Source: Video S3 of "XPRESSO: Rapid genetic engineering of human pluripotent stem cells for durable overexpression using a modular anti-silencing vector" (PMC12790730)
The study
The authors engineer human pluripotent stem cells to carry added genes, then differentiate them, including into cardiomyocytes. One gene is CoChR, a light-gated channel fused to EGFP, driven by the original EF1α vector or by XPRESSO (UCOE element, CAG promoter, WPRE).

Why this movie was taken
To test light control of electrical activity in confluent two-dimensional cardiac cell sheets made from CoChR cardiomyocytes. Square colour fields are optical mapping displays of a sheet; colour follows the optical signal, but the scale is not given. Focal illumination is applied at various rates and places. If this is Video S3, other segments may show beating cardiomyocytes under prolonged light, and EF1α or XPRESSO sheets with induced rotor-like arrhythmias under diffuse light. Title cards separate segments. Frame interval and scale are not stated.

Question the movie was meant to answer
Does illumination change electrical activity in CoChR cardiac cells, and if so, where and how?

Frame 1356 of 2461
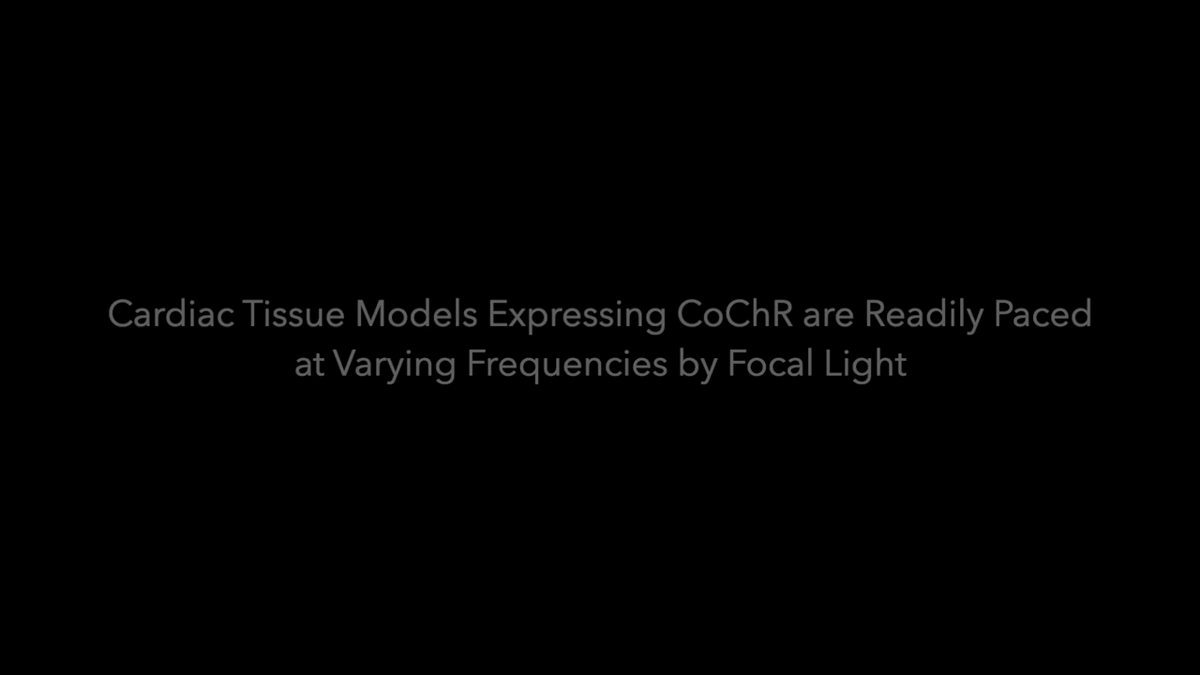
The system is a confluent sheet of cardiomyocytes differentiated from human pluripotent stem cells, engineered to carry CoChR, a light-gated cation channel fused to EGFP. In cardiac sheets generally, gap junctions join neighbouring cells, so a depolarised cell passes current to the next, sodium and calcium channels open there, and an action potential spreads as a wave. Each cell then stays refractory until it repolarises, which limits how fast the sheet can follow. Stem cell-derived cardiomyocytes often also fire spontaneously.

CoChR should give light a way into this circuit: illuminated channels open and carry inward current at rest. A small lit patch must depolarise enough cells together to overcome the current drained by their unlit neighbours; if it does, the patch becomes a pacemaker and the wave travels on into tissue that receives no light. The tests to watch for are whether waves start at the lit spot, follow its rate one-for-one, and move when the spot moves; spontaneous beating would do none of these reliably.

No tissue is visible yet, so its electrical state is unknown. The title card says CoChR tissue is "readily paced at varying frequencies by focal light", which is the authors' claim, still to be checked against the maps.

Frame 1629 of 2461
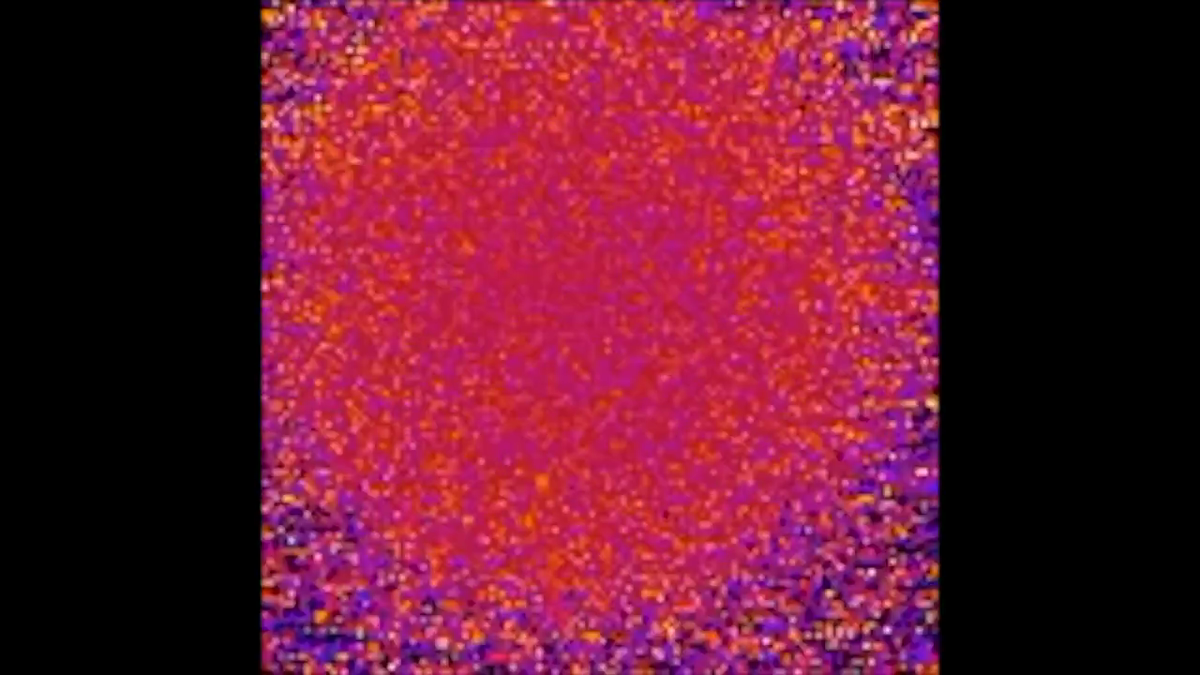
The cardiomyocyte sheet appears for the first time and is probably in diastole, its cells sharing one membrane state between beats. The optical signal is nearly even across the middle of the sheet, with no front dividing excited from unexcited cells and no focus of activity at either side. The speckle, worst at the margins and corners, is most likely weak signal there rather than cells firing out of step.

The segment card announces right-to-left pacing at 0.5 Hz, or one stimulus every two seconds. In similar stem cell-derived sheets, action potentials usually last a few hundred milliseconds, so at this rate the cells should spend most of each cycle repolarised, with sodium channels recovered and ready for the next CoChR-driven depolarisation. One map without a scale cannot exclude a sheet that is uniformly depolarised instead. Light capture is therefore still untested; a wave entering from the right side would be the first support.

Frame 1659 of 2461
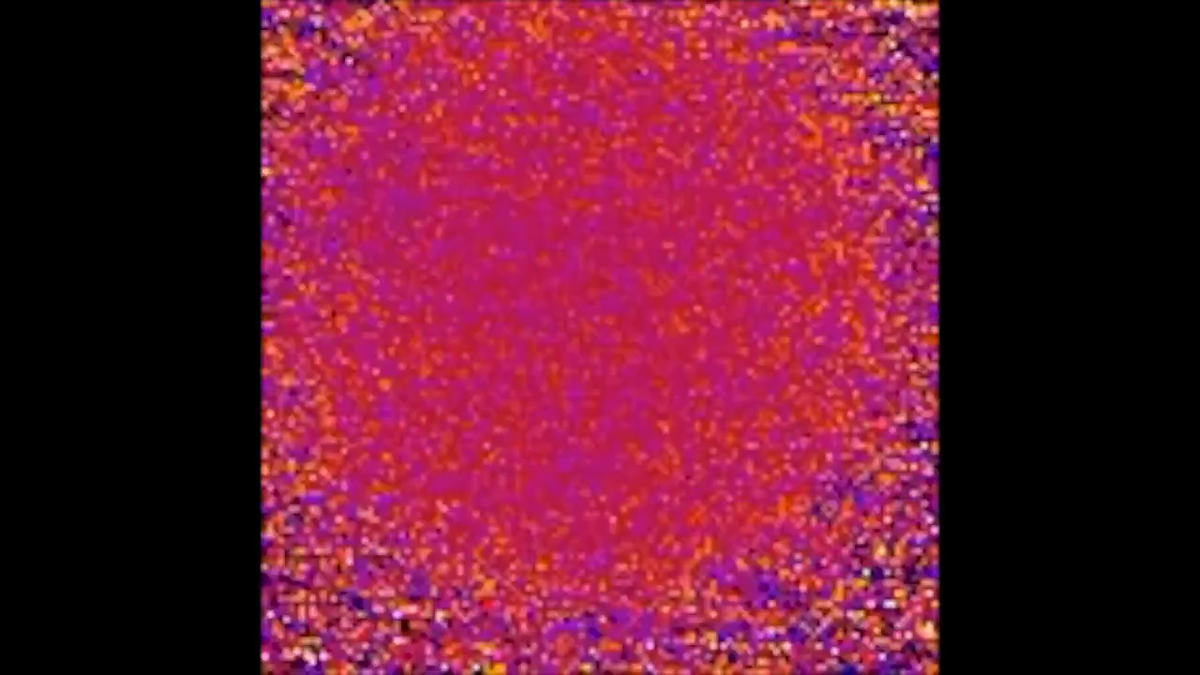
The sheet fires one action potential, launched at the lit spot and passed from cell to cell until it fills the mapped area. The light lands near the right side, its saturated disc being stimulus light rather than voltage. A region of lowered signal then surrounds that site and spreads far into unlit tissue, about equally toward the left, top and bottom. Lowered signal therefore probably means depolarised, as with some voltage dyes.

CoChR current probably brought the lit cells to threshold; beyond them, gap-junction current and the cells' own sodium and calcium channels would carry the smooth, unbroken front. Even spread suggests no strongly preferred conduction direction.

Recovery roughly follows activation: the right and centre repolarise while the left and lower rim stay depolarised, then the whole sheet returns to its earlier state. This supports diastole before the flash and weakens the uniformly depolarised alternative. One beat cannot establish one-for-one capture or fully exclude a coincident spontaneous beat.

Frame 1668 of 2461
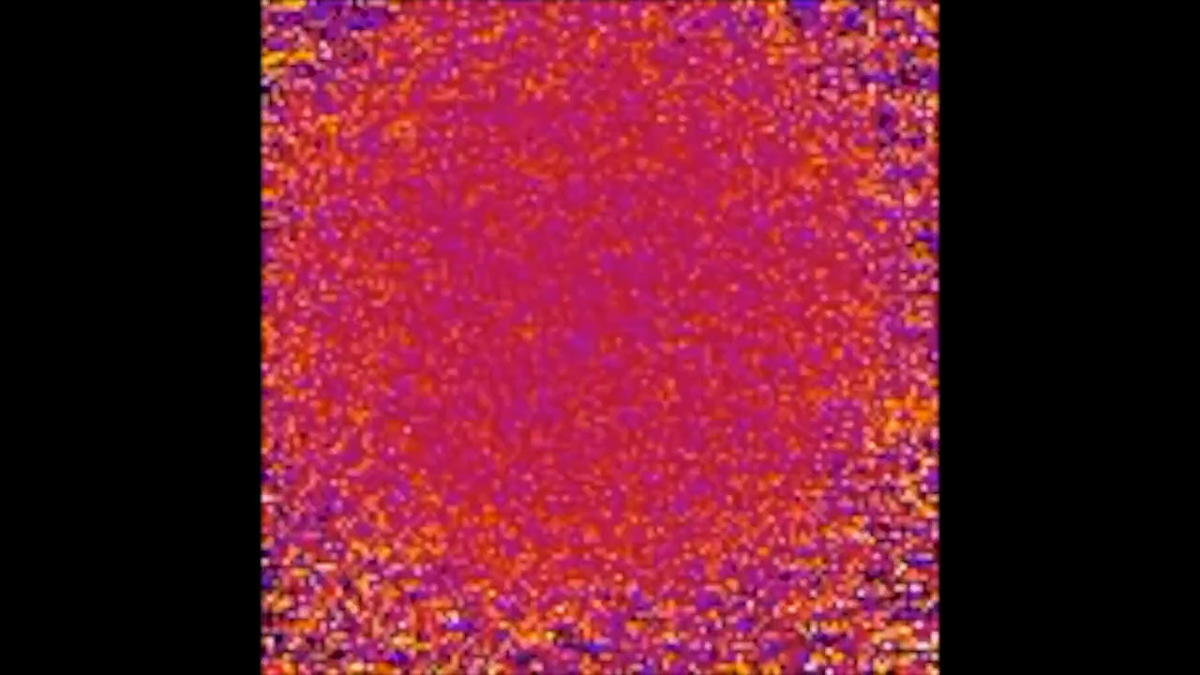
The sheet stays in diastole: its cells have repolarised together, and no new wave starts in the tissue while no stimulus spot is visible. The signal remains nearly even from the centre out to where noise takes over. The changes at the lower right reshuffle from moment to moment without spreading inward, so they are probably weak signal at the margin rather than cells firing there.

The quiet suggests that the paced beat ended cleanly, with no visible afterdepolarisation relaunching it and no wavefront circling back into recovered tissue. With CoChR closed in the dark, potassium currents are probably holding the cells near rest while their sodium channels recover. The pause fits a sheet waiting for its next light pulse, but it is too short to rule out slow spontaneous firing. One-for-one capture still needs another wave from the same lit site.

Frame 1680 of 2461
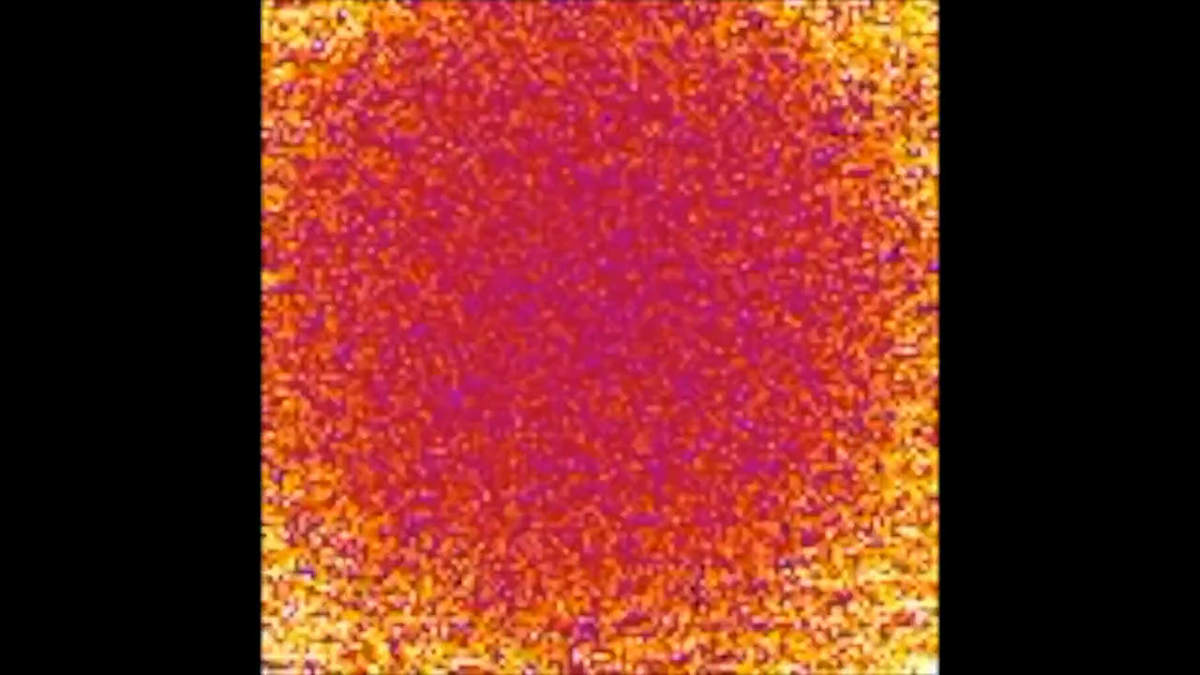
The sheet is still in diastole, its central cells holding a nearly steady potential with no lit spot and no wave crossing them. The rim signal falls briefly, then rises on all sides at once and stays raised for the moment, while the centre hardly changes.

Conducted excitation should enter from one place and sweep through the coupled cells, so this is probably not a beat. Nor is there an evident reason for only the rim cells to hyperpolarise together. A small change in background light or baseline, exaggerated where dye signal is weak, explains it better.

This behaviour also separates baseline from recovery. The rim fluctuation is strongest in the noisy corners and the same on all sides, whereas the last tissue to recover in the paced beat was a crescent on the left and below, opposite the lit spot, reaching well inside the usable tissue. Late recovery far from the light therefore stands.

The central cells have probably recovered excitability, but their quiet only shows that no spontaneous beat occurred in this short interval.

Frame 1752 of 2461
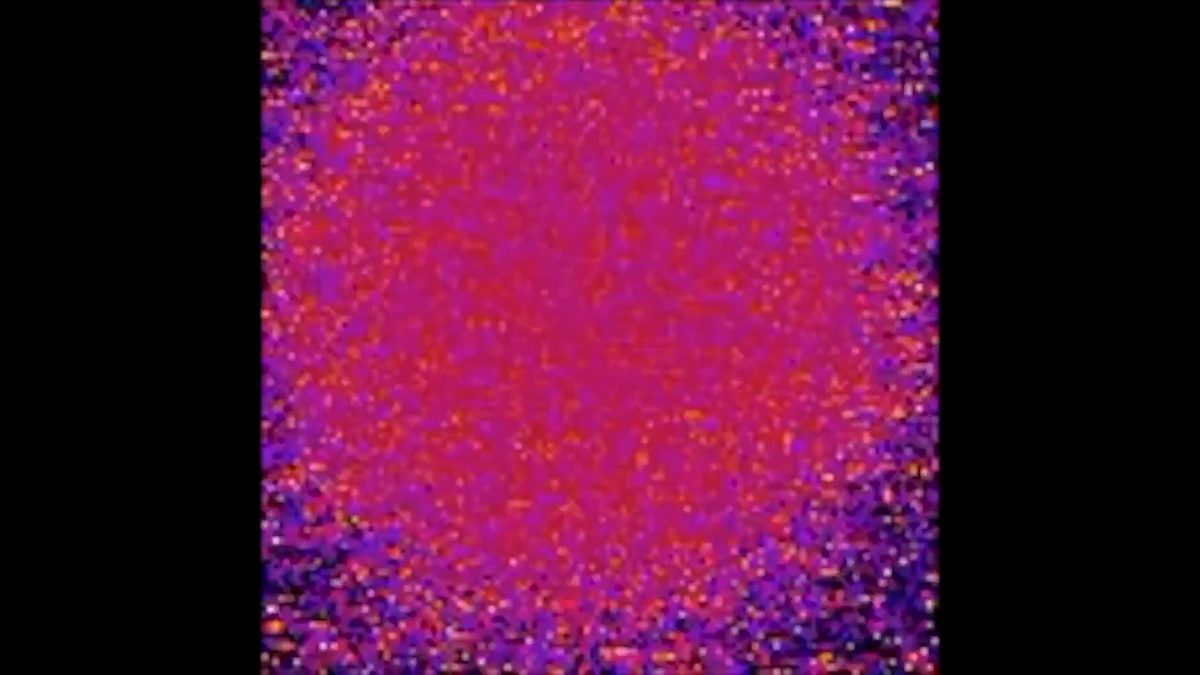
The sheet captures a second flash: light returns to the same spot near the right, and one action potential spreads from it across the mapped tissue before all the cells return to rest. The disc appears about 60 frames after the first, and a smooth wave then surrounds its position and advances left through unlit cells. CoChR current probably brings the lit cells to threshold again, with gap junctions and the cells' own sodium and calcium channels relaying the wave.

Recovery follows the same course as before. The right side repolarises first, and a crescent of cells on the left, curving round to the top and bottom, is last. Since cells that fire first usually recover first, the order again fits a wave from the right.

The long quiet that follows is diastole, with no extra beat and no re-entry. Only the rim signal swings low and high, on all sides together, while the centre barely shifts, so this is probably a shared baseline fluctuation where dye signal is weak.

Two flashes have now each been followed by one beat from the same place, which makes a coincident spontaneous beat much less likely. If the announced 0.5 Hz holds, 60 frames is two seconds.

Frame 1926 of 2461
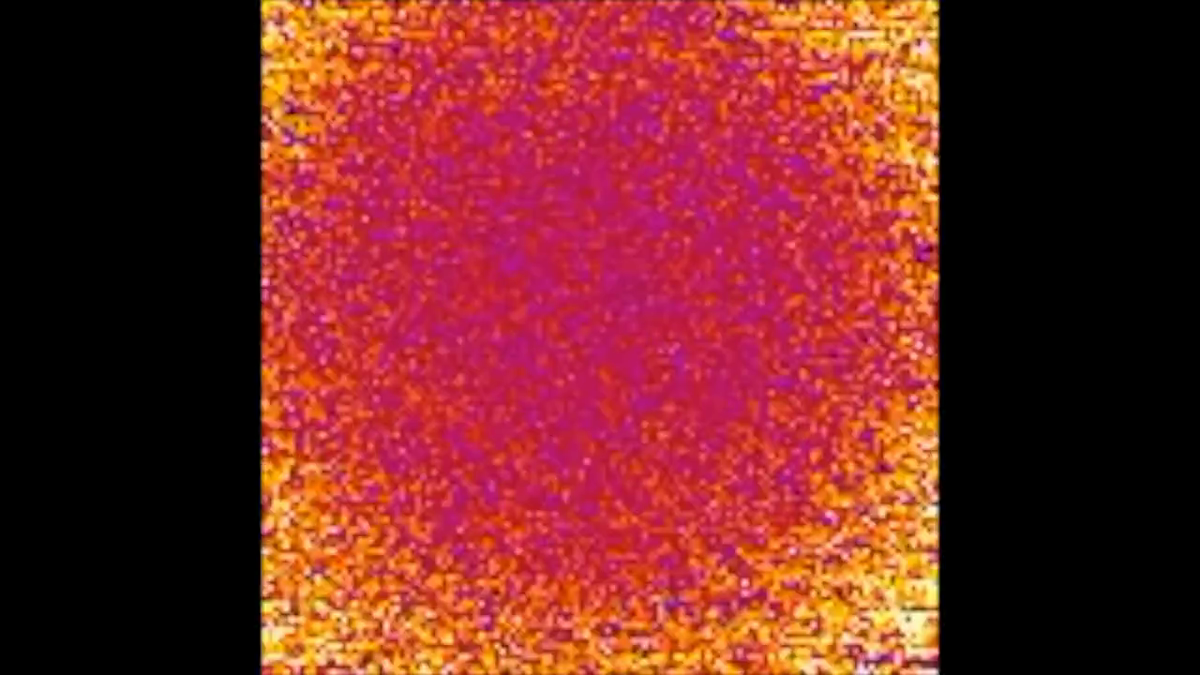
The sheet follows three more flashes at the right-hand spot one-for-one, so all five flashes of this segment have each produced one action potential. They come about 60 frames apart, always at the same site, and no beat appears without one. This is strong evidence that light sets both the timing and the origin, as expected if CoChR current makes the lit patch the pacemaker.

Each wave leaves the lit spot and advances left as one smooth front. About 15 frames after each flash the right and centre have repolarised while a crescent on the left, curving round to the top and bottom, is still depolarised. It does so whether the noisy corners happen to be high or low, so baseline fluctuation cannot explain it. Within another few frames potassium currents have probably returned these cells to rest too.

Central cells show a smaller drop in signal than cells farther out, even just behind the advancing front, when they have only just fired. The centre therefore probably gives a smaller fractional dye signal, and its paler look should not be read simply as early recovery.

Between beats the sheet rests for roughly two-thirds of the cycle, with no wave re-entering recovered tissue.

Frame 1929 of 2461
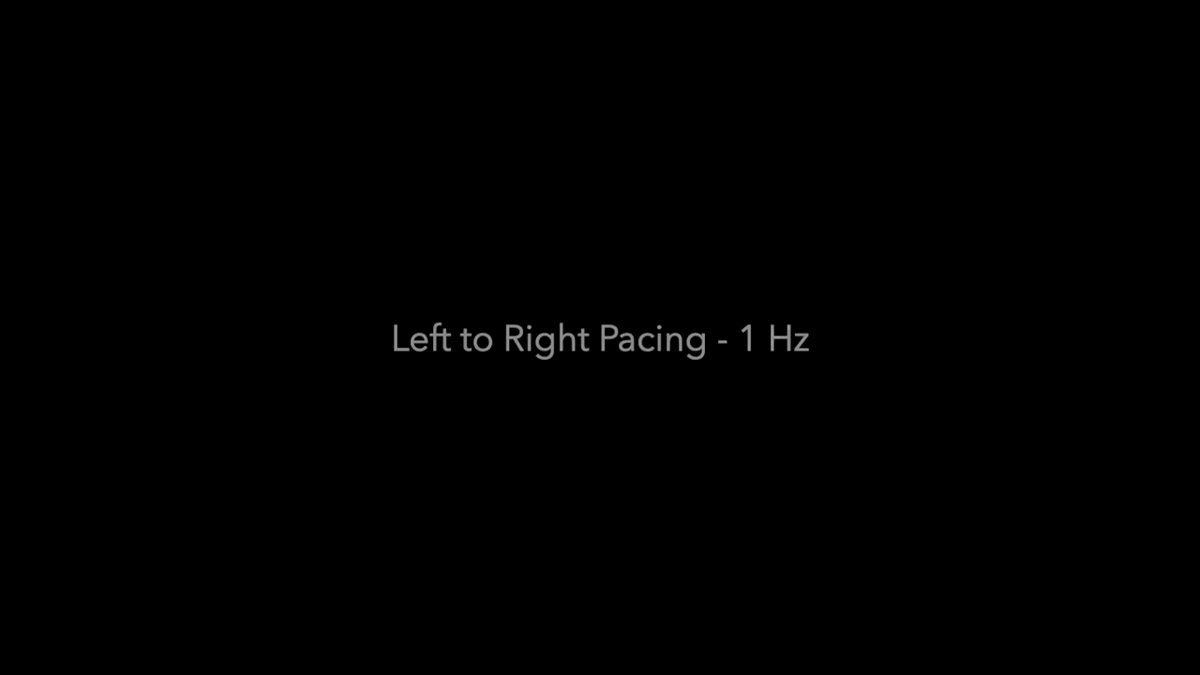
The right-to-left segment ends with the sheet at rest, its central signal even and no wave in progress, so nothing new happens in the tissue here. The card announces left-to-right pacing at 1 Hz, changing both the stimulated side and the rate.

Moving the light is the stronger test. The five beats so far kept step with the flashes, but a patch on the right that was unusually excitable could have helped each wave to start there. If CoChR current sets the origin, waves should now start at a lit spot on the left, and the right should be activated, and probably repolarise, last.

Doubling the rate should halve the spacing of beats from about 60 frames to about 30. Cardiomyocytes generally shorten their action potentials at faster rates, which preserves some diastole for sodium channels to recover. If recovery is too slow, waves should slow down or beats should drop out. Whether this is the same sheet is not stated.

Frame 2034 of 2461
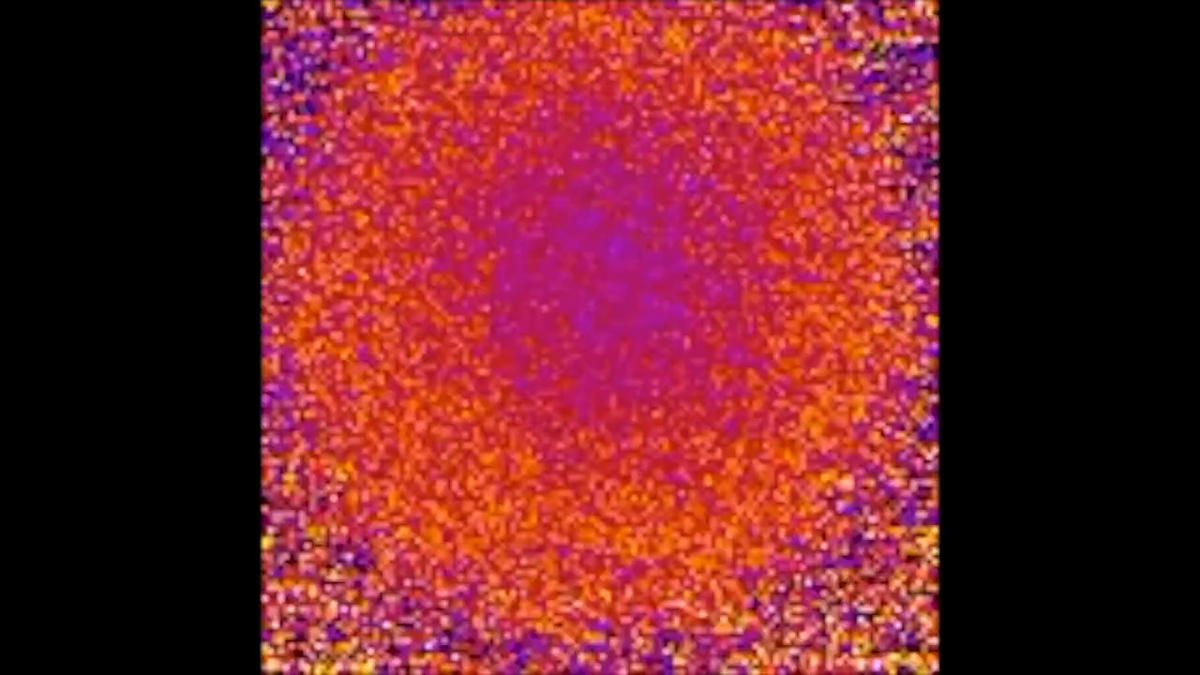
The cardiomyocyte sheet is probably in diastole at the start of the 1 Hz segment, waiting for its first visible light pulse. No lit spot appears on the left, and no front separates excited from unexcited cells. With CoChR closed, potassium currents should be holding the cells near rest.

The central cells give a lower signal than the ring around them. If lowered signal means depolarised, this could be a beat arising spontaneously in the centre, or cells there recovering last. But the change is gradual and nearly the same all round, which better fits the shared baseline fluctuation seen earlier, raising the weak rim signal while the centre stays near rest.

One map cannot separate these. A central focus should spread outward next, whereas capture by light should send a wave from a lit spot on the left. Neither has been seen yet, so moving the origin with light remains untested.

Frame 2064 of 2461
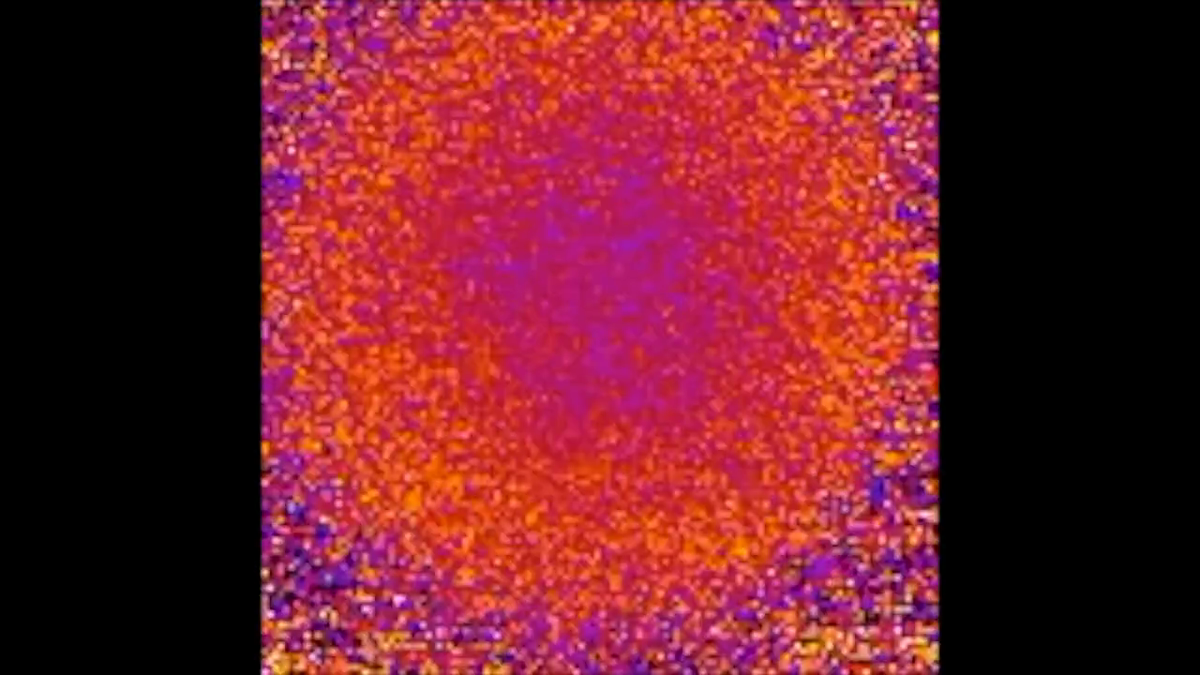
The sheet fires an action potential that now enters from the left, reversing the direction of the earlier beats. Depolarised cells fill the left half behind a smooth front bulging rightward, then excitation covers nearly the whole mapped sheet. Gap-junction current, with sodium and calcium channels opening ahead of the front, probably carries it into unlit tissue.

Recovery follows the same order: cells in the left-centre repolarise first, as potassium currents probably overtake the fading inward current, while the right side and the upper and lower rim stay depolarised longer. The whole sheet then rests, with no re-entry.

The reversal fits CoChR setting the origin and argues against a fixed focus on the right. The lit spot itself is not seen here, so a spontaneous left-sided beat remains possible, and one beat cannot show 1 Hz capture.

The lower central signal I queried earlier did not launch this wave and returns at rest without spreading, so it is probably baseline.

